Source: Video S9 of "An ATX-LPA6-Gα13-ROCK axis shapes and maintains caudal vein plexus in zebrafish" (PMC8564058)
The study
The authors use living zebrafish embryos to test what autotaxin (ATX), a secreted enzyme that produces the lipid lysophosphatidic acid (LPA), does in blood vessels of the tail, using mutants and drugs.

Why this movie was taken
It is the drug-treated member of a pair; the partner movie shows an embryo given only the solvent DMSO. A wild-type Tg(fli1:EGFP) embryo, with EGFP in endothelial cells (shown here in white on black), was treated with the ATX inhibitor ONO-8430506 (in DMSO) at 36 h post fertilization, when the caudal vein plexus (CVP) had already formed. Single panel, lateral view, confocal z-stack projection of the caudal region, dorsal up. From dorsal to ventral, the paper names the dorsal longitudinal anastomotic vessel, intersegmental vessels, caudal aorta and CVP. Endothelial cell-free gaps within the CVP are called columns. Images were taken every 30 min for 6 h; no clock or scale bar is visible in the frames supplied.

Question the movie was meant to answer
What, if anything, happens to the structure of an already formed CVP over the hours after the ATX inhibitor is added, and where?

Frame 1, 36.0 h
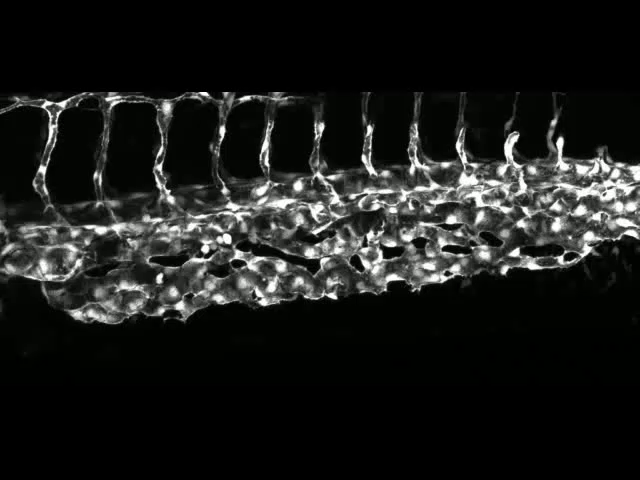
The caudal vein plexus of this embryo is already a finished network, and the experiment asks whether it needs continuing autotaxin activity to stay that way. Blood leaves the heart through the aorta, turns back near the tail tip and drains through this venous plexus, which other work shows arises when endothelial cells sprout ventrally from the caudal vein and connect, with later splitting of perfused channels by new pillars [PMC6026200]. Autotaxin makes extracellular LPA, and in cultured human endothelial cells LPA builds actin stress fibres through LPA6, Gα13, RhoA and ROCK [PMC4657331], so LPA probably sustains the actin tension that holds these cells in shape. ONO-8430506 should lower LPA production without having disturbed the earlier building phase.

At the start of treatment, endothelial cells form broad, connected channels below the caudal aorta, their thicker nuclear regions brightest with EGFP. Cell-free columns separate the channels, mostly as elongated openings with smooth, continuous endothelial borders, and a nearly unbroken ventral wall carries short projections and scallops. Toward the tail tip, a thin venous strand closes off the ventral side of two columns. A compact group of rounded EGFP-bright bodies already sits in the mid-plexus. Intersegmental vessels reach the dorsal longitudinal vessel anteriorly; most posterior ones end brightly at one height with dim segments above, so they probably leave the imaged depth rather than being unfinished sprouts. No drug effect can be judged yet; this is the baseline.

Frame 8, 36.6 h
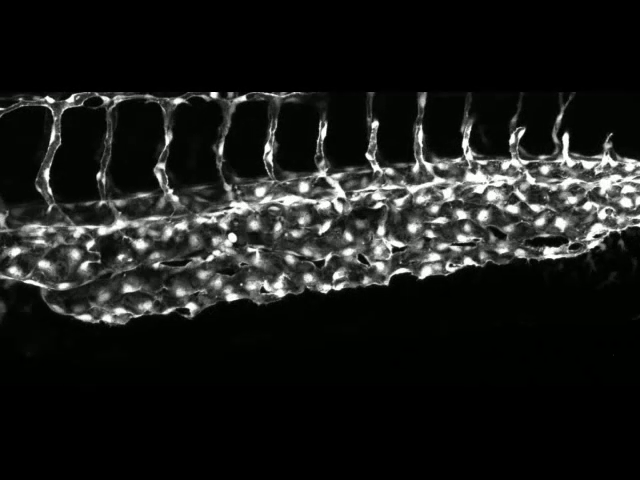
The plexus is losing its columns: within the first two imaging intervals after the inhibitor, neighbouring channels have pressed together across the gaps, and the clearly open space falls by more than half. Most of that loss was already present at the first scan after baseline, nominally 30 min. The long central column has closed to remnants, several smaller ones have become slits or vanished, and only the large opening near the tail tip stays widely open, though about a quarter smaller. Most gaps narrow dorsoventrally while the ventral wall moves little, so the channels are widening into the spaces between them rather than the whole plexus expanding outward.

The endothelial cells now look broad and thin, with bright nuclear regions set in dim cytoplasm, which suggests flattening and spreading. A loss of ROCK-dependent tension that lets blood pressure distend the walls could work this fast; so could active spreading, and this embryo alone cannot exclude a change in flow or handling. Intersegmental vessels keep their shape, so vessels are not failing generally. The rearmost one now reaches a little further dorsally, through growth or a slight change in imaged depth.

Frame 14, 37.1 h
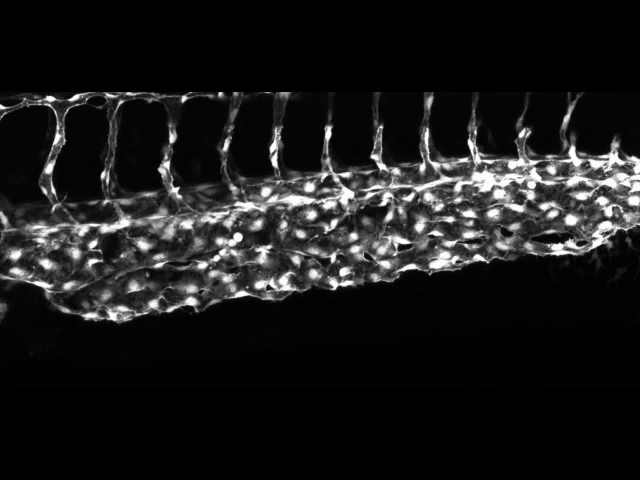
The plexus has nearly stopped losing columns, because little open space is left. The anterior-central gap has thinned to a slit, the small posterior opening has shrunk, and the large column near the tail tip is narrower though still open, while the total open area changes little. A thin EGFP-bright line still runs along parts of the closed central gap, so the opposing channel walls are probably pressed together there; the movie cannot tell whether they have fused or joined their lumens.

The ventral wall has lost some of its scallops and small pockets without bulging outward. This again fits channels widening into the gaps, whether by slackened walls or cell spreading.

A new event lies on the aorta-vein boundary beneath a posterior intersegmental vessel, where EGFP-bright rounded bodies gather into a compact mass. They could be endothelial cells preparing a venous connection, blood-lineage cells, or cells rounding up, and nothing here identifies them.

Intersegmental vessels stay intact. Their spacing increases slightly, probably from tail growth, which could stretch the columns lengthwise but is too small over this interval to explain the loss.

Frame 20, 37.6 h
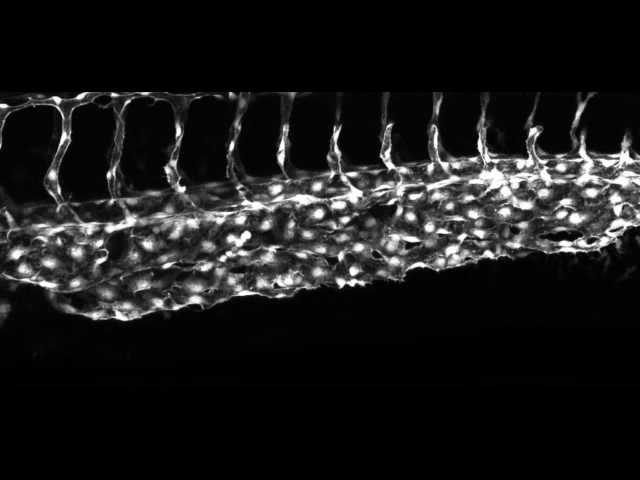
The plexus has largely settled into its filled-in state. The large column near the tail tip keeps almost the same length and opening, the thin strand-bounded gap below it persists, and only the small opening just anterior to it shrinks further. The closed anterior-central seam does not reopen. Column loss was therefore concentrated early, as expected if a tension-dependent shape relaxed quickly to a new balance, though slower cell spreading that has run out of open space would look similar.

The ventral wall is more serrated in its middle and rear portions, with short pointed projections. These endothelial cells probably remain protrusive rather than collapsing, but no organised ventral sprout forms.

The posterior intersegmental vessels persist; the bright base of one spans the aortic flank to the vein, possibly as a venous sprout. The tail has shifted backward as it lengthens, so growth explains much of the displacement. The cluster of rounded EGFP-bright bodies in the mid-plexus, present since the start, stays in place; its cells may be rounded endothelium or blood-lineage cells, and the drug cannot have produced those already there at baseline.

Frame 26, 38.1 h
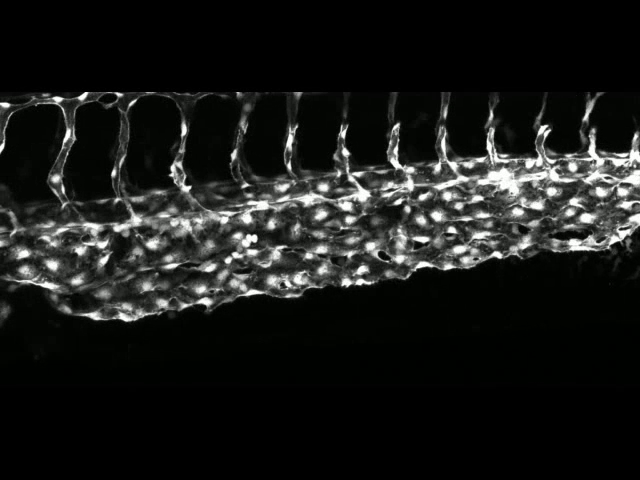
The plexus holds its filled-in state: the lost columns do not re-form, so about two hours after the inhibitor the change has not reversed. The large column near the tail tip keeps its length and nearly its opening, while a few small mid-to-posterior gaps look slightly clearer and rounder. Endothelial borders there are probably still adjusting locally, around a new balance rather than toward recovery.

The ventral wall is smoother in its middle and rear portions, so the pointed projections seen earlier were short-lived; these endothelial cells apparently extend and retract protrusions without building sprouts.

The mid-plexus bodies now resolve as a compact group of separate round cells. They could be rounded endothelial cells, or blood-lineage cells retaining EGFP in this haematopoietic region, which makes fragmentation less compelling.

On the posterior aorta-vein boundary, the compact EGFP-bright mass has grown. The bright bridge from the next intersegmental vessel toward the vein has thinned, so a stable venous sprout there is less likely. The intersegmental vessels and aorta otherwise stay intact, so the defect remains concentrated in the plexus.

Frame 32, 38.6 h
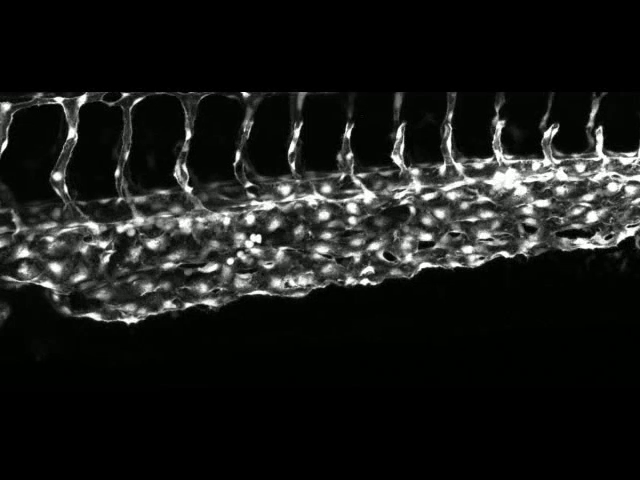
The plexus stays in its filled-in state, and the endothelial cells now make mostly local adjustments. The large column near the tail tip keeps nearly the same length and opening, and the small gap just anterior to it looks slightly rounder. The clearest change is anterior: a broad dim space just below the aorta-vein boundary, open or very thinly covered until now, loses about half its area as EGFP-positive cytoplasm moves across it. Some slits in the ventral half of the mid-plexus also narrow, and none of the lost columns re-forms. Opposing trends in neighbouring gaps suggest border remodelling around a new balance rather than recovery, so the main structural effect still belongs to the first hour.

The ventral wall loses another short projection anteriorly and stays continuous, without new sprouts. The compact round cells have shifted relative to one another while remaining discrete, which fits loosely attached cells, probably blood-lineage, better than debris, though their identity is unproven.

The intersegmental vessels persist, one anterior vessel has a smoother base, and the blunt posterior ends barely move. Much of the rest is the tail lengthening.

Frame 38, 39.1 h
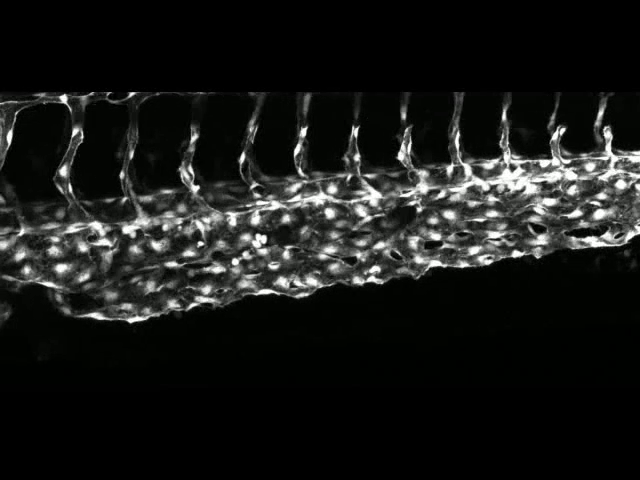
The plexus keeps its filled-in form over three hours into treatment, and its endothelial cells still reshape the borders of the gaps that remain. Anteriorly, the broad dim space below the aorta-vein boundary has almost filled with EGFP-positive cytoplasm, completing a closure that came well after the early loss. The large column near the tail tip stays open, and the small squarish gap in the posterior half lengthens a little while its neighbour flattens toward a slit. These opposing changes do not amount to recovery, because the lost anterior-central columns stay closed. The ventral wall forms no sprouts.

Another clear change lies between the caudal aorta and vein in the posterior half, where a compact, very EGFP-bright mass breaks into smaller bodies spread along the boundary, some reaching up beneath an intersegmental vessel whose base has slimmed. These may be loosely attached blood-lineage cells or endothelial cells rearranging for a venous sprout; the movie cannot distinguish them, nor tie them to the drug. The next vessel forward has a thicker bright connection to the vein, which partly revives the venous-sprout possibility.

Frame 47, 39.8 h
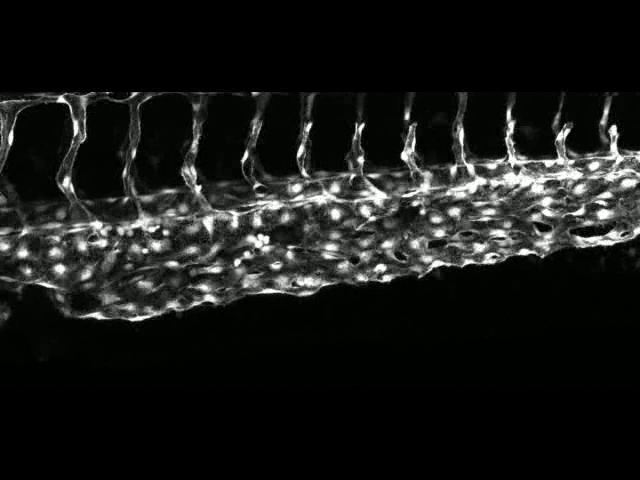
The plexus remains filled in, but its endothelial cells now move in opposite directions at different places. Near the tail tip the large column opens again, gaining roughly a quarter to a half in area as its ventral border smooths, and the small gap ahead of it grows slightly. Further forward, the squarish posterior gap flattens a little and some thin slits narrow. The total open space hardly changes and no lost column returns, so local pressure or tension probably shifts around a new balance rather than closing every gap steadily.

The other new event is anterior: a row of small, round EGFP-bright cells now lies just beneath the boundary between caudal aorta and vein, where few were distinct before. Arrival within one imaging interval fits mobile or circulating cells lodging there better than endothelial breakdown. They may be blood stem and progenitor cells, which in other work seed this tissue at about this age, but local rounding remains possible.

In the posterior half, the bright mass along the same boundary spreads into flatter strands without forming a clear new venous sprout. Intersegmental vessels stay intact; the fourth from the front is more continuously EGFP-bright, probably because more of it lies within the imaged depth.

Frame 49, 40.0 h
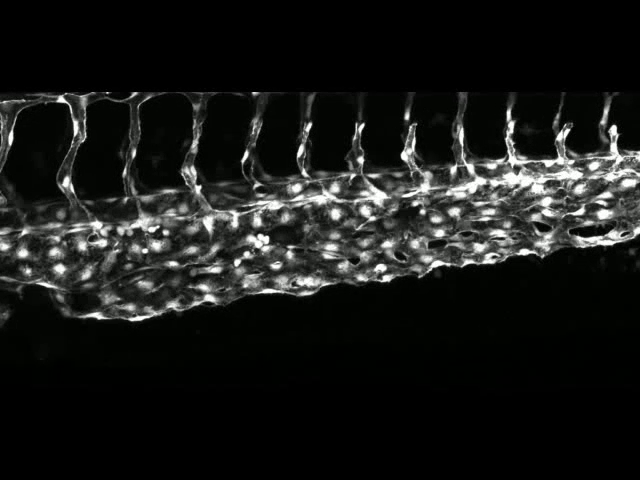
The plexus shows no measurable change over this interval. The large column near the tail tip, the small gaps ahead of it and the closed anterior-central seam all keep their shape, and the ventral wall keeps the same short points. The round EGFP-bright cells under the anterior aorta-vein boundary and the compact mid-plexus group also hold their positions.

The interval is shorter than the 30-min sampling step, so both frames probably show the same acquired time point, with slight differences in sharpness from video encoding. The stillness therefore cannot show that the endothelial cells have stopped remodelling, or that the round cells have lodged firmly rather than passing through. The reading remains that the inhibitor-treated plexus is filled in about four hours after treatment, without recovery, while the intersegmental vessels and aorta stay intact. Attributing that state to lost LPA signalling still depends on the DMSO partner.

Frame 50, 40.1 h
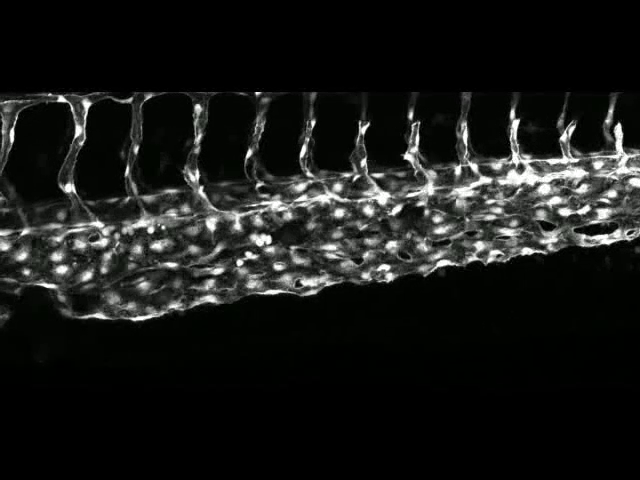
The endothelial cells are still slowly closing some of the plexus's remaining gaps. This frame is evidently a new acquisition, so the change probably represents the full 30-min step. The squarish posterior gap flattens to a slit, losing more than half its area, while the large column near the tail tip and the small opening ahead of it barely change, and a nearby slit opens slightly. No lost column returns, which fits slow, uneven narrowing after the rapid early closure.

Beneath one posterior intersegmental vessel, the bright mass on the vein reaches the vessel base through a thick strand, enclosing a small dark space. This strengthens the case for a venous sprout over loose blood cells, though a connected lumen is not shown. The round anterior cells are fewer and dimmer, and the mid-plexus group rearranges, as expected of mobile cells.

The intersegmental vessels persist, and the rear ones still end bluntly at one height with dim segments above, as expected where they leave the imaged depth.

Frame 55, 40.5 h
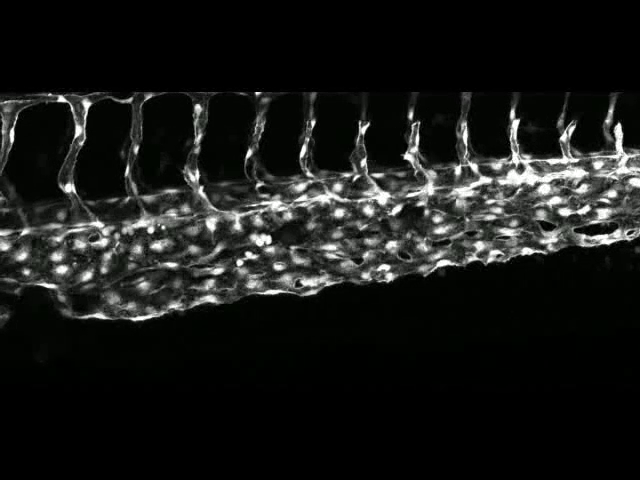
The plexus shows no measurable change over this interval. The posterior slits, the large column near the tail tip, the closed anterior-central seam and the ventral wall all keep their shape, and the thick strand under the posterior intersegmental vessel still reaches the vein. Even the small round cells, which rearranged between earlier acquisitions, stay exactly in place. Because loosely attached cells would be unlikely to hold so still, both frames probably show the same acquired time point. The stillness therefore says nothing about whether the endothelial cells have stopped remodelling.

The held view does show several discrete round EGFP-bright cells still lying beneath the anterior aorta-vein boundary, so that group has thinned rather than cleared. Nearby, endothelial cells ring a small round dark space that was not outlined at baseline and became distinct only at about 38.5 h. It is therefore unlikely to be a surviving column; it may be a newly bordered pillar, or a space beside the foot of the second intersegmental vessel. Over four hours into treatment, the inhibitor-treated plexus remains filled in without recovery, while the aorta and intersegmental vessels stay intact.

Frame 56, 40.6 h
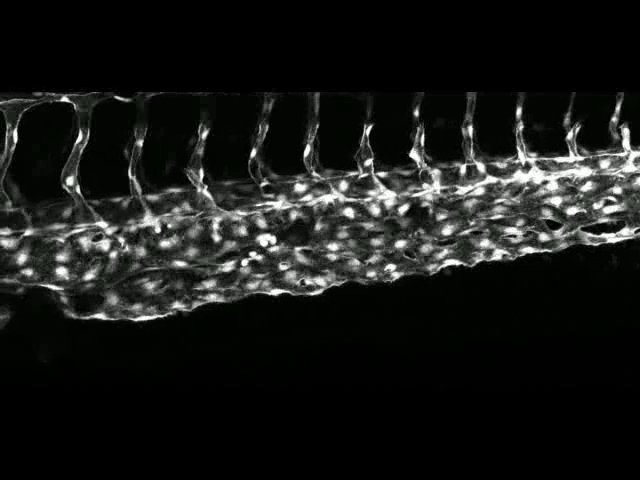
The endothelial cells make only small changes to the plexus's remaining gaps, and this frame is a new acquisition: the mid-plexus round cells have rearranged and spread slightly apart. In the posterior half, one ventral slit narrows and others lose a little contrast, but most keep a bordered opening, so little or no closure can be claimed for this step. The two largest posterior openings barely change, and no lost column recovers. The ventral wall stays continuous and loses some small points.

Along the aorta-vein boundary, the strand beneath the posterior intersegmental vessel persists, and the dark space it encloses shrinks. A vessel further forward also has a thicker bright extension toward the vein, keeping venous sprouting possible in more than one segment.

The fourth vessel from the front now lacks its dorsal half, ending level with the other blunt vessels; a shift in imaged depth explains this better than regression.

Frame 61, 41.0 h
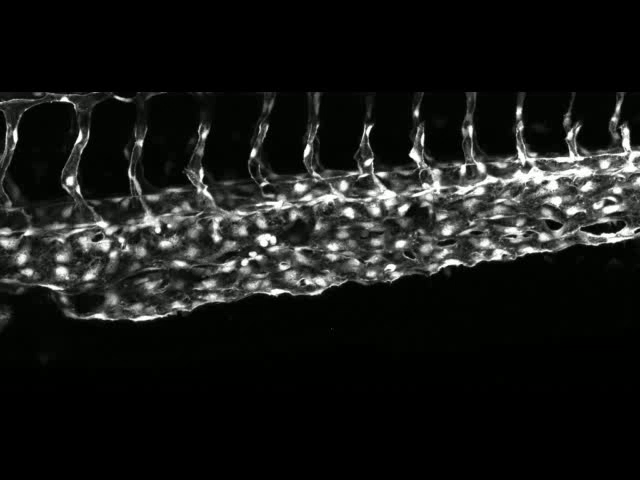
The plexus shows no measurable change over this interval. The two largest openings near the tail tip, the closed anterior-central seam, the ventral wall and the strand beneath the posterior intersegmental vessel all keep their shape, and each round cell in the mid-plexus group stays in place. Those cells rearranged between earlier acquisitions, so this is probably one acquired time point held on screen, and it cannot tell us whether endothelial remodelling has paused.

The held view is slightly sharper and shows several narrow slits in the ventral part of the posterior half still open, with dark interiors and EGFP-positive borders, so small column remnants survive there. About five hours into treatment, the endothelial network remains filled in without recovery, while the aorta and intersegmental vessels stay intact.

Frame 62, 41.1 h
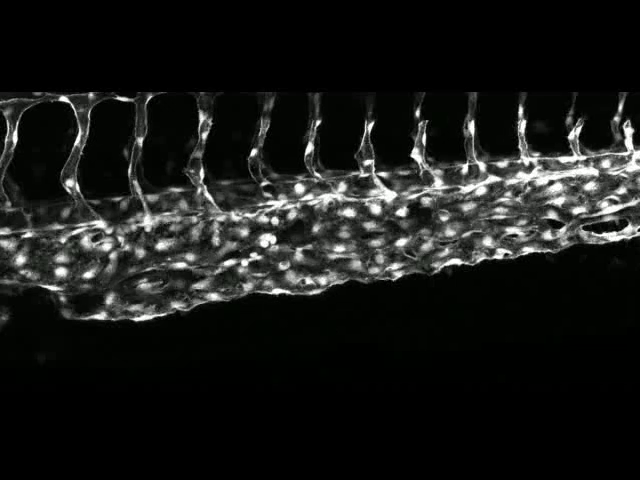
The endothelial cells keep trimming the small posterior gaps five hours into treatment, and the rearranged mid-plexus round cells mark this as a new acquisition. The opening just anterior to the large tail-tip column flattens, and several ventral slits shrink or lose their dark interiors. The large column stays open, so closure remains slow and uneven, without recovery. Just above it, an EGFP-bright border lengthens into a continuous strand, probably an endothelial cell elongating along a channel wall, though a slight depth shift could also reveal it.

Along the posterior aorta-vein boundary, the lumpy bright mass smooths into a long band and its link to an intersegmental vessel base thins. That favours endothelial cells aligning along the vein and weakens the case for a stable venous sprout.

The fourth intersegmental vessel shows its dorsal half again, which supports the earlier view that its disappearance was a depth effect rather than regression.

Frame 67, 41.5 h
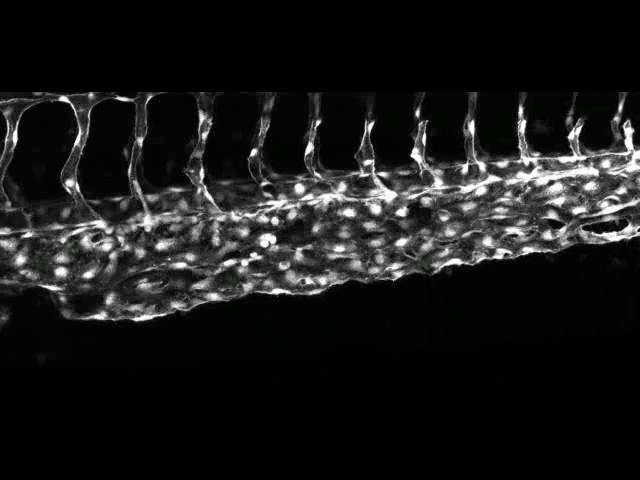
The plexus shows no measurable change over this interval. The large column near the tail tip, the flattened opening just ahead of it, the closed anterior-central seam, the ventral wall and the long band on the posterior vein all keep their shape. Each mid-plexus round cell also stays exactly in place, although that group rearranged between earlier acquisitions, so this is probably one acquired time point held on screen. It cannot show whether endothelial remodelling has paused.

In the held view, endothelial cells beneath the second intersegmental vessel still ring a small dark space. That ring became distinct only partway through treatment, so it has lasted for several acquisitions but is not an original column that resisted closure. Over five hours into treatment, the plexus remains filled in without recovery and without clear endothelial loss, while the aorta and intersegmental vessels stay intact. Loss of column shape, rather than loss of vessels, remains the best description, and linking it to lowered LPA still requires the DMSO partner.

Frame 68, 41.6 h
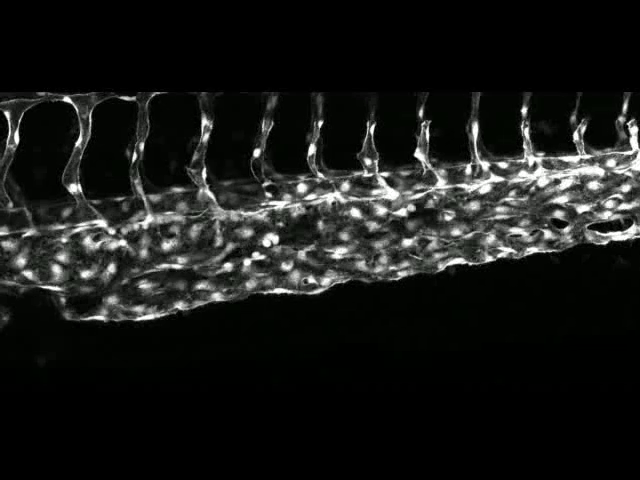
The endothelial cells are still reshaping the few spaces left, and at this step the posterior openings relax slightly rather than close. The mid-plexus round cells have rearranged again, with the dorsal pair gone from view, so this is a new acquisition. The flattened gap just ahead of the large tail-tip column becomes rounder, and a curved slit anterior to it shows a clearer dark interior, while a tiny pocket at the ventral wall fills. The large column barely changes. Such small, reversible changes fit borders fluctuating around a new balance, with no anterior-central column returning. Beneath the second intersegmental vessel, the ringed dark space flattens and loses contrast.

The bright strand above the large column has broken into shorter pieces, so the earlier reading of a cell elongating there now looks doubtful; a depth shift or brief shape change is likelier. The long band on the posterior vein persists, and the intersegmental vessels and aorta stay intact.

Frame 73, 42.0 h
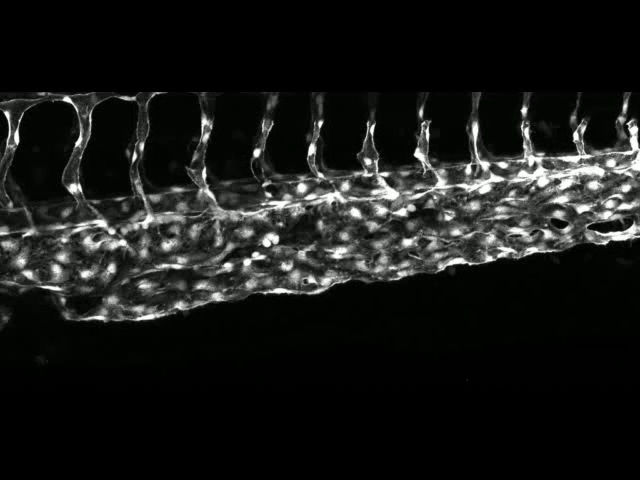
The plexus shows no measurable change over this interval. The tail-tip openings, the closed anterior-central seam, the ventral wall and every mid-plexus round cell stay in place, so this is probably one acquired time point held on screen and cannot show that remodelling has stopped.

Endothelial cells beneath the second intersegmental vessel still partly ring a flattened dark space. Just posterior to it, a row of small round cells remains along the aorta-vein boundary, so some of that group, possibly blood progenitors, persists there.

Six hours into treatment, the endothelial cells remain a connected sheet-like network that lost most of its open column area in the first hour, much of it by the first scan, and did not rebuild it, while the aorta and intersegmental vessels persist. The DMSO partner kept its large columns open through the same six hours although its tail lengthened just as much, so growth and the imaging routine alone do not explain the loss. This fits a continuing need for autotaxin to maintain the formed plexus, probably through LPA-driven ROCK tension, but neither tension nor LPA is measured here, and these are single embryos.

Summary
The caudal vein plexus drains blood from the tail through channels whose endothelial cells must hold cell-free columns open between them. At 36.0 h this network was complete, with elongated columns along most of its length. By the first scan after baseline, nominally 30 min, the endothelial cells had widened or spread into the gaps and about half to two thirds of the open column area was gone; after the second scan the total changed little. Later changes were local: a dim anterior space filled between about 38.1 and 39.1 h, mid-plexus slits thinned, and the scalloped ventral wall grew about twice as smooth. The large column near the tail tip shrank until about 39 h, then widened by a quarter to a half around 39.8 h and stayed wider than at its smallest, while the small gap ahead of it grew steadily from 38.1 h. The plexus did not bulge; with the aorta, its posterior half became about 13% shallower. The tail lengthened by about 10%, as in the DMSO partner. The aorta and intersegmental vessels remained. Loss of LPA-driven ROCK tension would explain slackened, distended channels, but active spreading could look similar, and neither tension nor blood flow was measured.

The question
After inhibitor addition, the formed plexus loses most of its columns and becomes a nearly continuous endothelial sheet, without obvious endothelial loss. The effect lies in the plexus, strongest in its anterior and central parts; openings near the tail tip survive. The first two scans show the loss and 40.0–42.0 h show no general recovery. The DMSO partner keeps its large columns, and its open column area does not fall, over the same six hours, which argues against growth, maturation or imaging as the cause. In other untreated embryos pillar density also falls after 36 h, but by pillars fusing and splitting channels apart [PMC6026200], not by gaps filling. A companion cross-section video of the inhibitor group shows a plexus lumen enlarging, while the DMSO cross-section keeps separate channels, so widened and perhaps merged lumens are likely. The comparison rests on single embryos, this projection cannot show wall fusion, and a drug effect on flow remains possible.

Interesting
Posterior columns survive and partly widen after an initial narrowing. Pressure, vessel age or local LPA signalling may differ along the tail. Confidence is high for survival, moderate for widening. Measure column area by position in several treated and DMSO embryos, with flow imaging.

Most closure happens within the first interval, before slower remodelling. This suggests mechanical relaxation more than growth or division; in other zebrafish vessels, weakening circumferential actomyosin makes endothelial cells enlarge and vessels dilate [PMC12848307]. Confidence is high for the timing in this embryo, low for the mechanism. Image every minute with an endothelial myosin or actin reporter, stop the heartbeat, and compare ROCK inhibition and drug washout.

Round EGFP-bright cells sit in the mid-plexus from the start, others gather on the posterior aorta-vein boundary from about 37.1 h, and more appear beneath its anterior part around 39.8 h. They may be blood stem and progenitor cells settling in a niche whose shape has changed, although rounded endothelial cells remain possible. Confidence is low to moderate. Use a blood-progenitor reporter with fli1 labelling, and compare numbers and residence times with DMSO.

